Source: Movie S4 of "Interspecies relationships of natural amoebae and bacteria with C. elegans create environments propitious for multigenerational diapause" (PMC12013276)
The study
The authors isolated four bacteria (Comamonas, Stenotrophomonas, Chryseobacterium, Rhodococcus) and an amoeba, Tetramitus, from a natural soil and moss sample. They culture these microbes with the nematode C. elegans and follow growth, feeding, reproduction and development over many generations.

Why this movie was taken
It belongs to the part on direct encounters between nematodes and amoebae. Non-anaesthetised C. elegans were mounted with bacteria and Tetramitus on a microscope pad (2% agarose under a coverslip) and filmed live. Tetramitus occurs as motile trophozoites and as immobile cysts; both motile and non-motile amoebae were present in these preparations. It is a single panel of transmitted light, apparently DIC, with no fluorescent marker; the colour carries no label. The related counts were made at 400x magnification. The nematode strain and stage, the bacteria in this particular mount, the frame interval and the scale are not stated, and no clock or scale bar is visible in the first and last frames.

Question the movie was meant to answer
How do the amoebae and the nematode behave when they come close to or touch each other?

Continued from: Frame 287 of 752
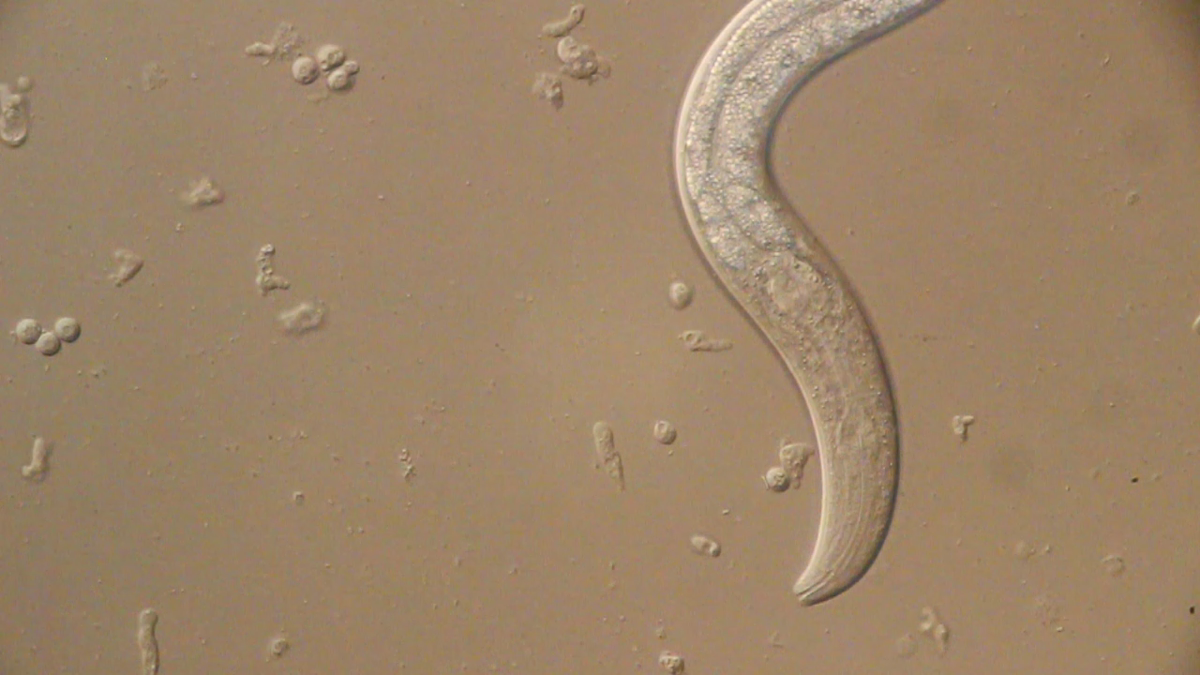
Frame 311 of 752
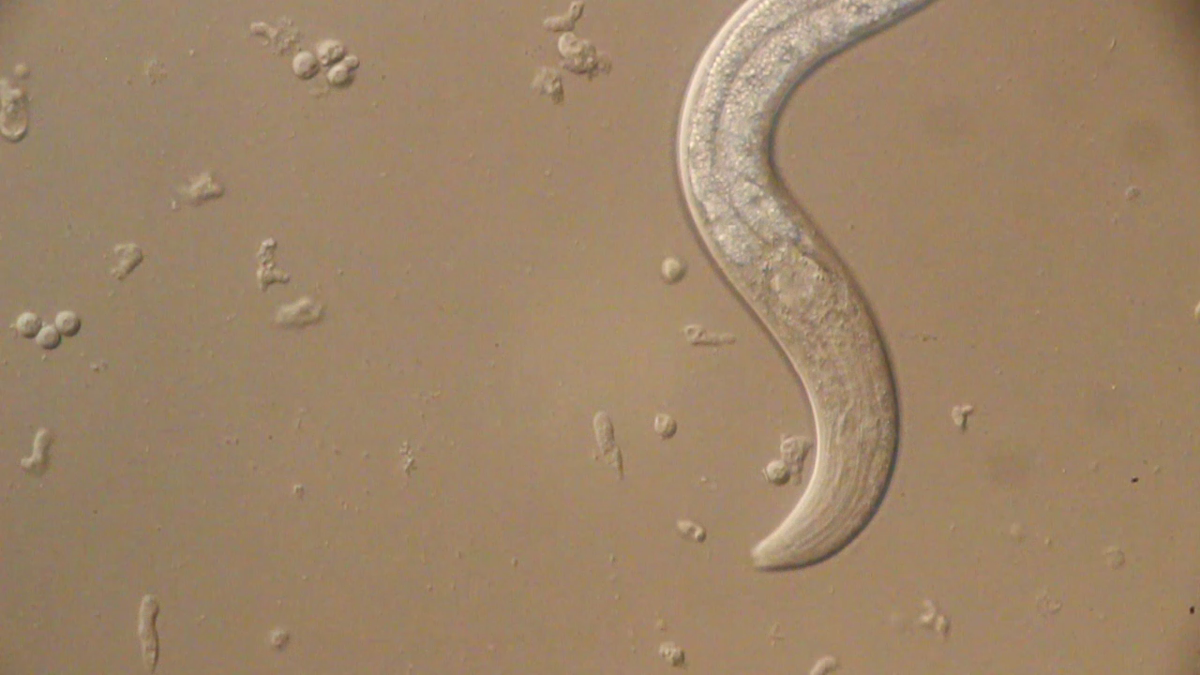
The worm deepens its head bend again, continuing the return stroke of its local search, probably as muscle on the concave side contracts while the opposite side lengthens. The lips swing inward in steps, moving early, nearly pausing, then curling quickly at the end. The terminal bulb hardly advances relative to attached amoebae, so bending, not crawling, carries the mouth.

The head now curves around the paired cells, but its lips still point past them. The pair stays put beside the cuticle without being pushed or eaten, and neither party retreats. The oval cell ahead of the lips drifts away in the direction of the swing, as does the round cell by the body bend. Slow flow already carried both, so the head may add little. The irregular amoeba there keeps its extended lobe but makes no contact. Farther off, a slender amoeba bends without travelling far, probably a living trophozoite reshaping its cortex.

The pharyngeal lumen becomes sharper, then fainter; pumping could do this, but focus or head rotation could too.

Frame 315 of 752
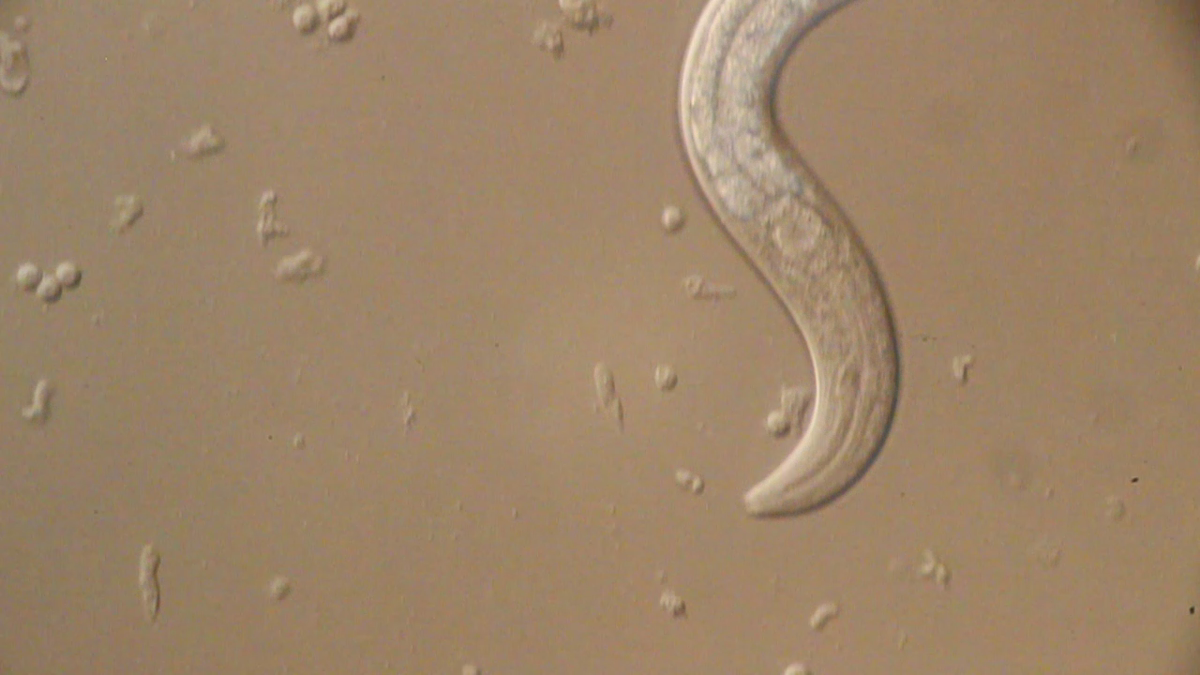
The worm continues to curl its head inward, though only slightly, probably as muscle on the concave side keeps shortening. The mount moves again and carries everything with it, but relative to amoebae at the same level the lips still gain a little ground, which the uneven readout noted earlier would not explain. The terminal bulb stays in step with the attached amoebae, so the worm is not crawling. The lips edge toward the oval cell without touching it, and the paired cells beside the head are neither displaced nor swallowed.

The pharynx and terminal bulb become clearer while gut granules and fine specks on the pad fade, so the focal plane has probably shifted within the worm. That weakens pumping as an explanation for the changing lumen in the last note. Irregular amoebae soften while round cells remain distinct, as expected if trophozoites lie flat and round cells stand taller; the softening is not encystment.

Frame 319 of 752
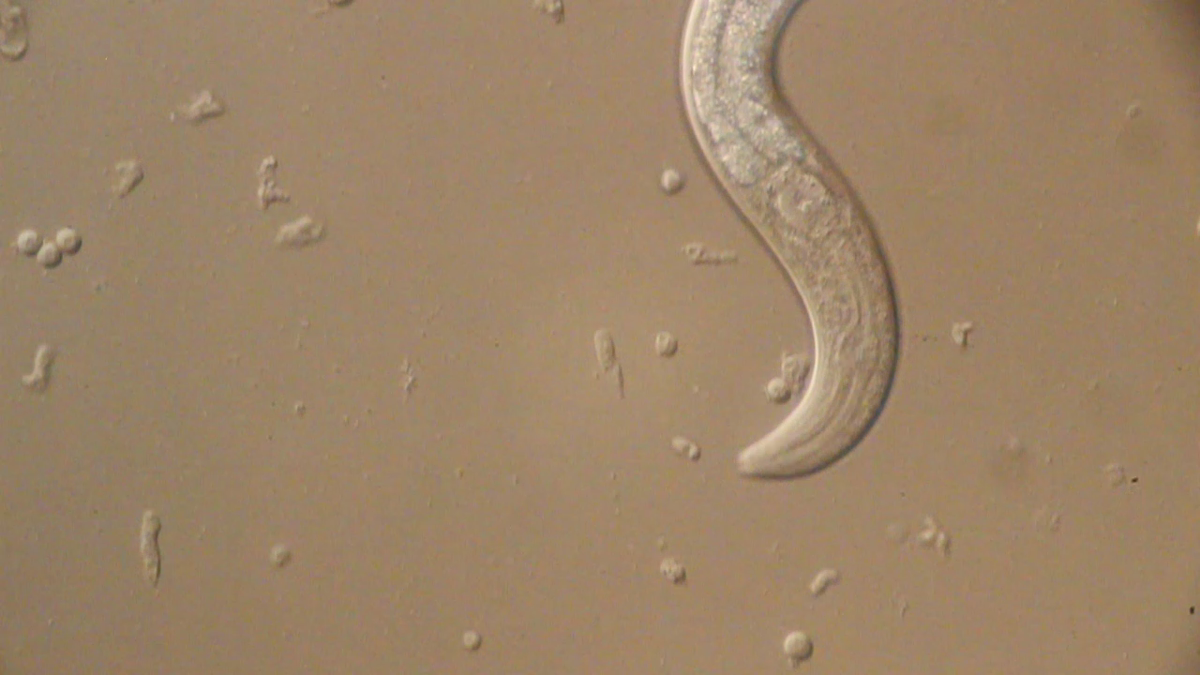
The worm keeps curling its head inward while its body creeps headward at most very slightly. Once the continuing mount shift is discounted, the lips gain by about a tenth of a body width, inward past the paired cells. The front of the intestine edges headward along the body's own track by only a few per cent of a body width, and the terminal bulb, softened by blur, shows no gain that can be measured. Most of the lip movement is therefore bending, probably from muscle on the concave side. The slight creep of the gut fits body-wall muscle farther back pushing the body along its curve, as in its earlier slow advances, though gut shifting inside the cuticle could explain it too.

The paired cells remain beside the concave cuticle and are not dragged along, so nothing suggests that they adhere to it. The lips close a little of the gap to the oval cell without touching it. The grinder region of the terminal bulb looks clearer, but its appearance also depends on focus, so pumping remains unresolved.

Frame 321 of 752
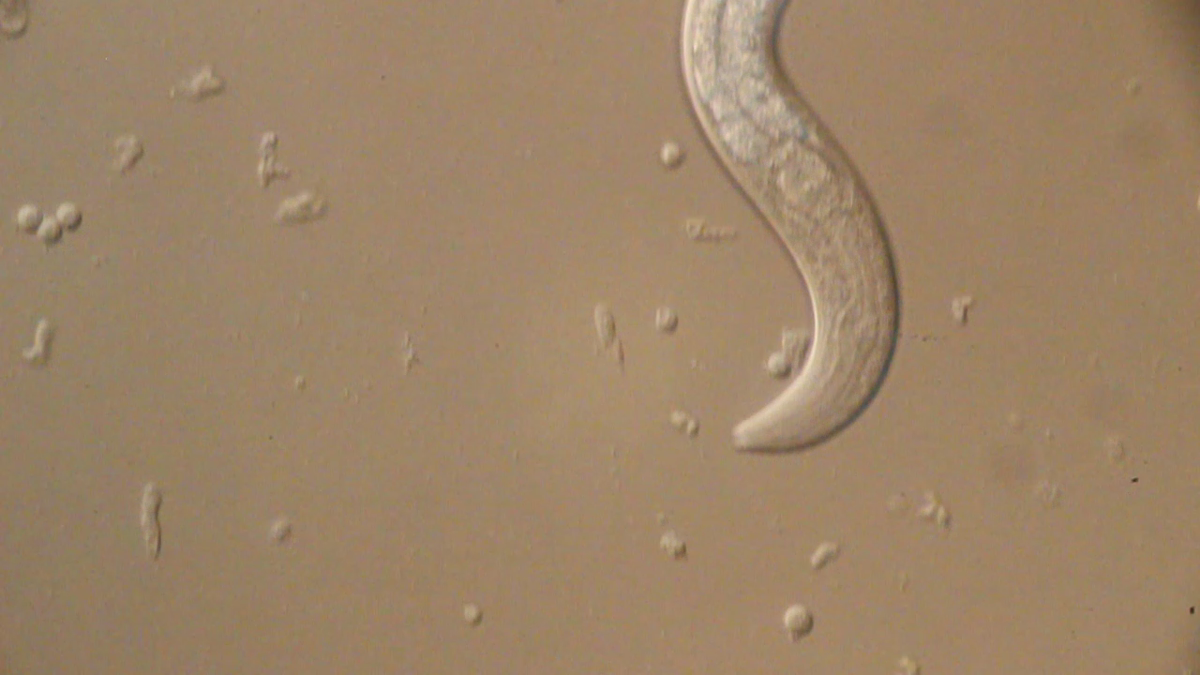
The worm probably continues its slow headward slide, although the step is small. The mount carries everything the same way, but the lips and terminal bulb move slightly less than neighbouring amoebae, which leaves them a little farther along the worm's own track. The front of the intestine gains less, so part of the bulb's advance may be the pharynx moving inside the cuticle. The S-bend hardly changes, as expected if body-wall muscle holds the curve while the body slips through it; this is not a new head sweep.

The lips point past the paired cells and come marginally nearer the oval cell without touching it. The pair keeps its position against attached neighbours as the concave cuticle slides by, which further argues against adhesion to the worm. The worm neither recoils nor ingests a cell. The bulb and anterior pharynx blur again, probably from focus and motion, so pumping cannot be judged.

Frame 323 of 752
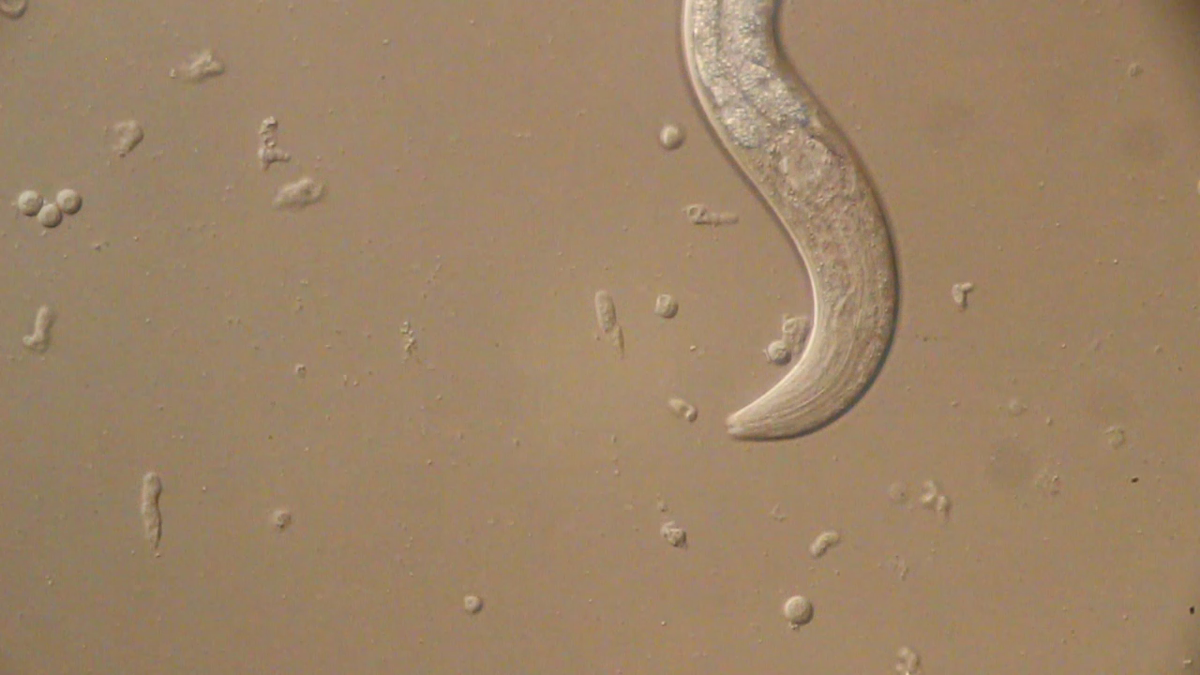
The worm's lips edge a little farther along its own curve, narrowing the gap to the oval cell without touching it, and its slow headward slide continues. Once the continuing mount shift is discounted, the terminal bulb moves headward past attached amoebae at its level by about as much as in the interval before, a few per cent of a body width, and the front of the intestine follows by less. The lips gain more than the bulb, so the head is bending or extending as well, although the sharper focus also makes the tip easier to see. The paired cells stay beside the concave cuticle without being swallowed.

The focal plane has returned to the finer structures: gut granules and long striations in the head, probably muscle or pharyngeal lining, are sharp again. Several amoebae show a clear round compartment, perhaps a nucleus or contractile vacuole, and the irregular ones regain their outlines, confirming that they had not rounded up. The pair's round cell shows internal structure and a small marginal projection, so it may be a rounded trophozoite and not a cyst. Pumping remains unresolved.

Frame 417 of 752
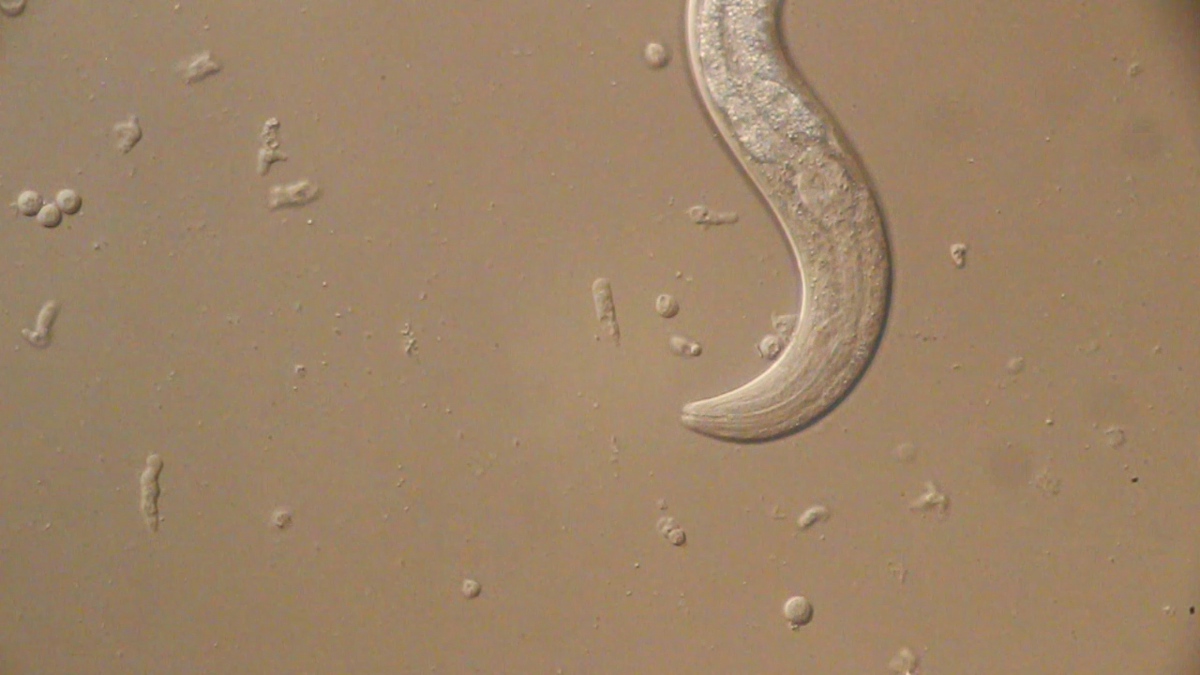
The worm combines another head-scan cycle with a headward slide. Its head curls inward, straightens quickly away from the paired cells, then curls back more gradually, probably as tension passes between opposing muscles. The terminal bulb and front of the intestine advance together by about a quarter of a body width: slowly at first, fastest while the head straightens, hardly at all through most of the return curl, then onward again at the end. Body-wall muscle is therefore probably pushing the body along, most effectively while the head opens.

The concave flank comes to press close against the paired cells, which shift sideways, mostly during the straightening stroke, as a nudge from the cuticle would do. They are not carried headward with it, and the worm does not recoil, so there is no sign of adhesion or avoidance.

The oval cell drifts tailward through both strokes, as do several loose cells, supporting slow flow; the lips reach roughly where it had been only after it has gone. Nearby, an elongated amoeba with a tail becomes blunter and shifts steadily toward its broad end, while the round cell next to it stays put. It goes several times more slowly than the loose cells, so it is probably an attached trophozoite crawling with its broad end leading, although the flow runs the same way. Ingestion is not visible.

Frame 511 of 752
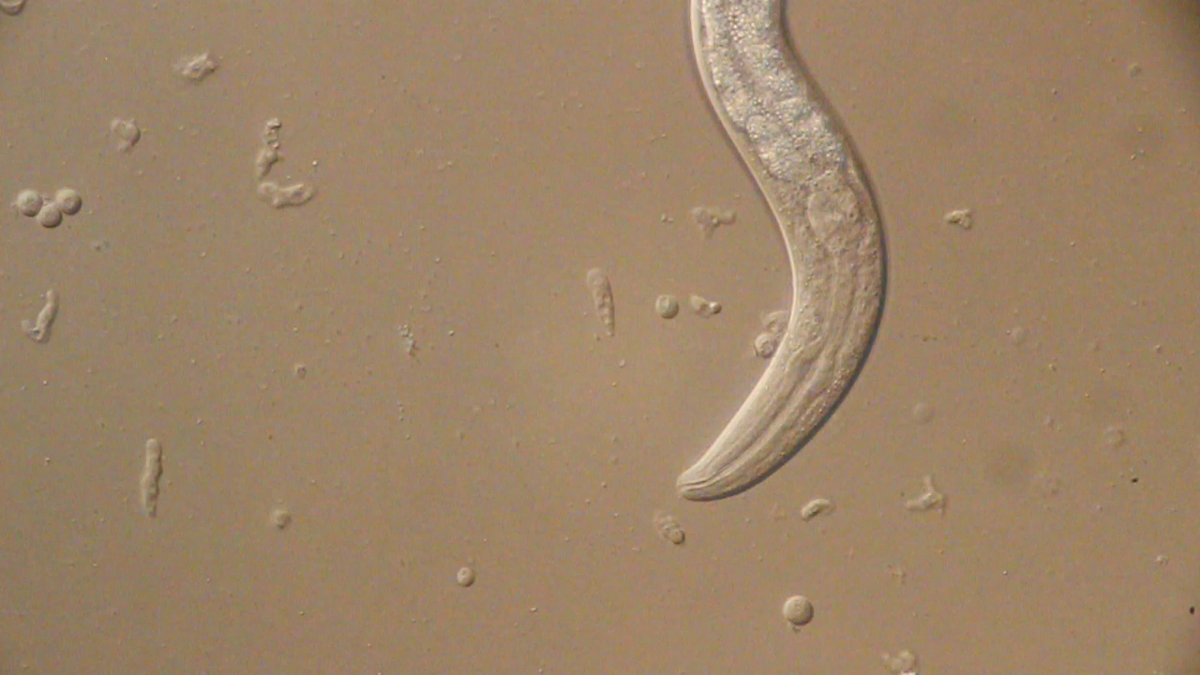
The worm advances in short steps while it keeps scanning with its head. The head uncurls, curls back, straightens further, then begins to curl again, probably as contraction alternates between opposing head muscles. The terminal bulb moves headward mainly on the two straightening strokes and holds its gains in between, while attached amoebae stay put. This repeats the earlier coupling, so body-wall muscle is now more convincingly pushing the body forward.

The flank stays against the paired cells and shifts them slightly sideways, as a passive push would, without carrying them headward. The second straightening brings the lips close beside a granular amoeba ahead, but it remains outside the mouth and the worm swings off as in earlier cycles, so avoidance need not be invoked.

The small oval amoeba drifts tailward in step with a faint round cell across the worm, which favours shared flow over crawling. By contrast, an irregular amoeba beside the body spreads into a more branched outline in place, probably an attached trophozoite extending lobes.

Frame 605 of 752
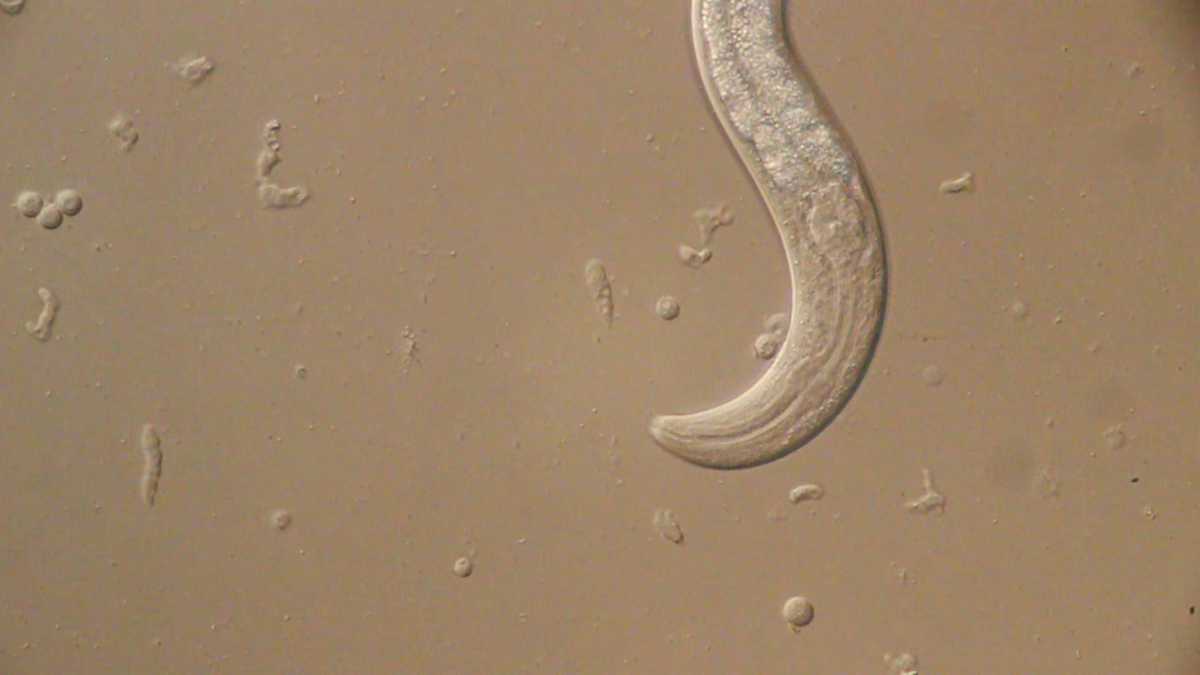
The worm keeps scanning with its head while its stepwise advance slows and then stalls. The head curls inward, opens in two steps, then curls back even further, probably as contraction passes between opposing head muscles. The terminal bulb and front of the intestine edge headward by about a tenth of a body width up to the opening stroke. The bulb then holds that gain through the return curl without slipping back, and the gut follows only slightly, so the body progresses less than in the cycle before.

At fullest extension the lips come up to, and possibly touch, the granular amoeba ahead. It remains in place with little change, so the worm neither swallows nor dislodges it, and the gradual return curl resembles earlier cycles more than a recoil. The paired cells stay beside the flank, barely shifted.

The small oval amoeba moves tailward and ends next to the branched one beside the body. Loose cells on both sides drift the same way, so flow probably brought it there, though it travels somewhat further, leaving room for some crawling. The branched amoeba reshapes in place, and neither fusion nor engulfment is visible.

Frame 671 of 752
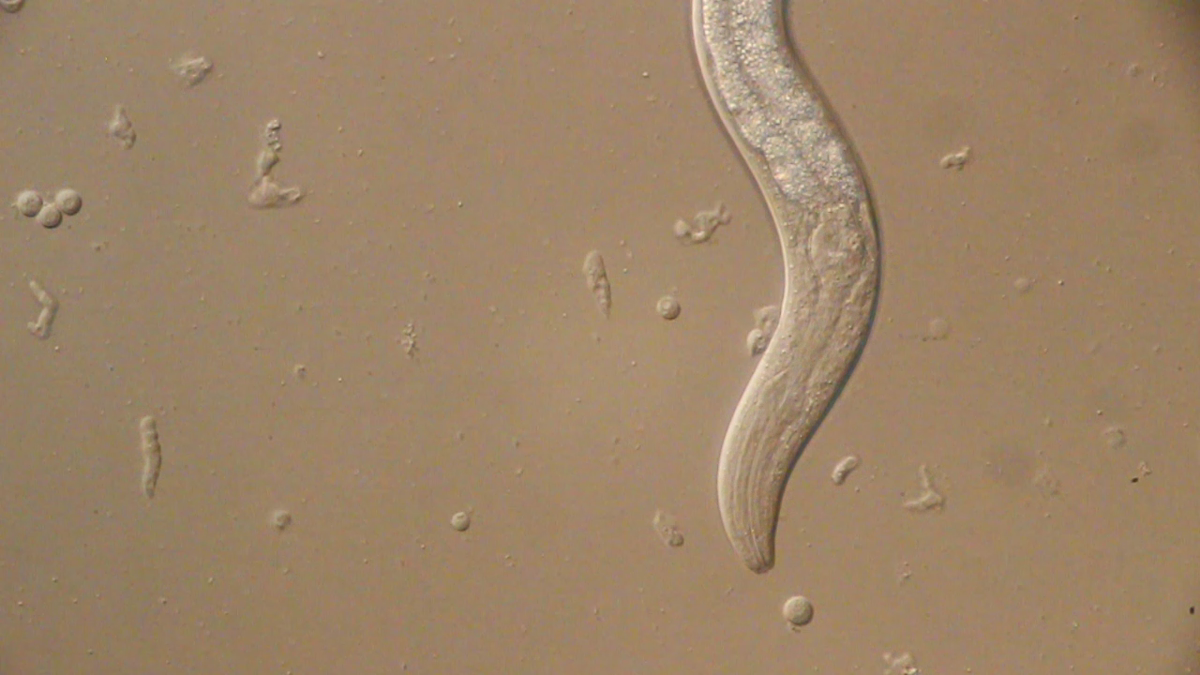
The worm sweeps its head through an unusually wide arc and slides forward again, probably as muscle on the formerly shortened side relaxes and the opposing muscle contracts. The head opens, hesitates with its lips at the granular amoeba, then passes over that cell and curves to the opposite side. The amoeba reappears in its old place, with a slightly altered outline, so even this overlap brings neither ingestion nor dislodgement, and the worm does not recoil. The two may lie at different depths, leaving firm contact unproven.

The terminal bulb and front of the gut advance past attached amoebae during the sweep, so the earlier stall was temporary. The flank presses the paired cells slightly sideways without dragging them headward.

A kidney-shaped amoeba turns and moves away from the approaching head, faster as it nears, while its branched neighbour stays put; displaced fluid probably pushes it, though crawling remains possible. The small oval amoeba drifts tailward with other loose cells along the branched one's side, without visible engulfment.

